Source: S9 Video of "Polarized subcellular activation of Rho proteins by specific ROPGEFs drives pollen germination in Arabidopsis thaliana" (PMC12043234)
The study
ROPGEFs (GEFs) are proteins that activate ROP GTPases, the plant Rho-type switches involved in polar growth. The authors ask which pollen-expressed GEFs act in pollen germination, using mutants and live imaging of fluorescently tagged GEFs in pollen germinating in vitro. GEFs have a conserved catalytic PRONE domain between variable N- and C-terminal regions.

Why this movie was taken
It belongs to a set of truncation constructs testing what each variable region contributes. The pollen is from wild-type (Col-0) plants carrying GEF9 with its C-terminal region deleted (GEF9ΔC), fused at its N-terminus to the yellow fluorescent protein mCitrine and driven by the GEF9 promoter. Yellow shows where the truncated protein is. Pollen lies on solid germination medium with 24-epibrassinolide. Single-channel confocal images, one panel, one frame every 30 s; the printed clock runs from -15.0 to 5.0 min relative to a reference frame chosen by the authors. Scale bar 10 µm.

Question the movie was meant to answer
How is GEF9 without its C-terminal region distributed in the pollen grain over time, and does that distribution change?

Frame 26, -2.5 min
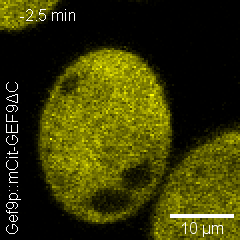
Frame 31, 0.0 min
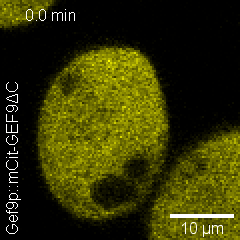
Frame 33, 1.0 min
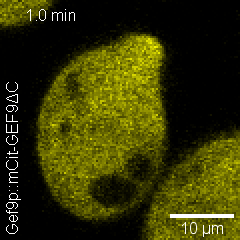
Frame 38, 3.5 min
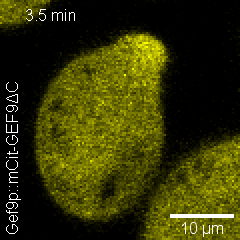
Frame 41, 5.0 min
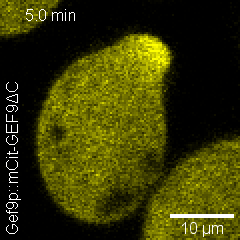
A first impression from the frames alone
GEF9ΔC accumulates in the tip after the outgrowth has almost stopped. Seen: the tip appears by 1.0 min and advances little afterwards. Its signal dips near 2.0 min, then climbs to the strongest and most confined zone of the movie at 5.0 min, while mid-grain cytosol stays about the same. Inference: passive filling should track added tip volume, so a rise without growth suggests retention, for example by active ROP through the PRONE domain, by an N-terminal interaction, or on vesicles building up beneath the dome. A truncation that shows no membrane crescent beforehand but still gathers in the tip would separate two targeting steps: C-terminal-dependent site marking, and later C-terminal-independent tip retention. The alternative is that organelles leave the tip, or the section cuts it more centrally, so more cytosol is sampled.

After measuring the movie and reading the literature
Truncated GEF9 brightens the new pollen bulge late
In one pollen grain, a shortened GEF9 protein that makes no visible patch before germination becomes nearly twice as bright in the new bulge as in the grain, after the bulge has stopped lengthening but while it appears to widen and the imaged section is changing.

What cannot be tested comes first: no inert cytosolic marker, z-stack or ROP-binding mutant accompanies this construct, so the proposed retention through ROP, the N-terminus or vesicles has no test here, and the count is one grain.

What is seen: GEF9 without its C-terminus does not mark the germination site in this grain, but the young bulge later becomes the brightest part of the cell. The tip-to-grain ratio is about 1.25 at emergence, 1.44-1.48 at 1.0-1.5 min, 1.36 at 2.0 min and 1.9 at 4.5-5.0 min, while a fixed mid-grain box stays level. The final tip exceeds the brightest grain cytosol by 1.47, and clipping makes this an underestimate. In raw levels the rise since 1.0 min is smaller, 1.27-fold.

Two parts of the reader's account do not hold. The apex is still, but the right flank moves out about 1.3 µm and the dome section gets larger. And the section or position changes during the rise: grain area jumps by about a tenth between 3.0 and 3.5 min, and both neighbours change. The dip and climb should not be read as recruitment kinetics.

The signal fills the dome without a rim. Comparison movies, one grain each, show tip excess without a late climb: GEF8ΔC is bright at once, full-length GEF9 peaks at 1.0-1.5 min and falls, and nonpolar GEF12 reaches 1.80-1.89 before losing focus. The GEF8 C-terminus alone, without PRONE, rises to 1.4-1.7 as its tube lengthens. S518A changes little. Thus 4 of 5 show some excess, but 0 of 5 repeat the late climb. In favour of something specific, none of the five matches the 1.47 over the brightest cytosol.

The paper shows this grain in Fig 3C. S6D Fig plots 14 grains: by eye two or three are high, the mean is about 1.1 and several fall below 1, in a larger measuring region. The text does not discuss the late tip of this construct, but reports a second accumulation of full-length GEFs and a cytosolic rise of ROPs. Earlier imaging describes a slow bulge and delayed vesicle-associated accumulation at its end.

My reading: a real, variable, dome-filling enrichment of a kind known for germinating pollen, with timing distorted by a changing section. Two targeting steps remain possible, at about 15%. The test is GEF9ΔC beside free red protein, with z-stacks in many grains.

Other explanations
1. Specific C-terminus-independent retention (PRONE with active ROP, N-terminus, or vesicle binding): about 20%. For: tip/p99 body of 1.47, above all five comparison movies; GEF8ΔC is also tip-enriched (1.7-2.2 from 0.5 min on); some GEF8ΔC and S518A traces rise after time 0. Against: no rim; GEF8ΔC was already 1.44-1.56 before emergence and its tip/p99 is 1.0-1.3; CTerm and GEF12 also show tip excess; only two or three of 14 GEF9ΔC traces are clearly high, the mean is about 1.1, several are below 1 (by eye).
2. Refocusing as the sole cause: about 15%, and likely a contributor. For: grain section and both neighbours change at 3.0-3.5 min, as the steep rise begins. Against: the tip edge was already sharp at 1.0 min (80-20% width 0.45 µm); mid-grain is flat; in uniform cytosol refocusing cannot exceed the grain's own maximum. It could still reveal a bright zone that already existed out of plane.
3. Gain, bleaching or clipping: rejected. Mid-grain flat, right neighbour dims, clipping lowers the tip.

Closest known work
Nearest: PMC4404733 (opened). Germinating Arabidopsis pollen forms a slow bulge, and vesicle-associated ARO1-GFP increases strongly at its distal end with a delay (21 of 27 tubes). Same stage and pattern; different protein, tens of minutes instead of about 3. PMC12043234 (opened, source): same grain and traces, no comment on the late tip. PMC11712023 (opened): VPS13a and the RabA4b vesicle marker gather at the site, VPS13a later in the tube tip; different proteins. PMC3871813 (opened): PRK2 interacts with the RopGEF12 C-terminus; no tip result for a C-terminal deletion in the passages read. PMC7057574 (abstract only): rice pollen RopGEFs. Left as new: only that a GEF lacking its C-terminus can show such a bulge enrichment, in 1 grain.

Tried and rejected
Noise (SE 0.01 against a change of 0.5), gain change, bleaching and clipping rejected. No tip membrane crescent found; full-length GEF9 at -5 min does show one by eye, so a crescent would have been visible. GEF12 is unusable after 2.5 min (body falls 48 to 32; segmentation loses the tube at 3.5 min). My first draft said GEF12 does not show tip excess; a check contradicts this (1.80-1.89) and it is corrected. GEF8-CTerm is noisy and its tip is misplaced at -2.0, -0.5 and 5.0 min. S518A has a site gradient of about 1.5 already before emergence. Main-movie registration fails in frames 37 and 40 (bottom-edge detection caught a vacuole). CRIB4 and ROP movies were not opened (five-movie limit), only their Fig 4 panels.

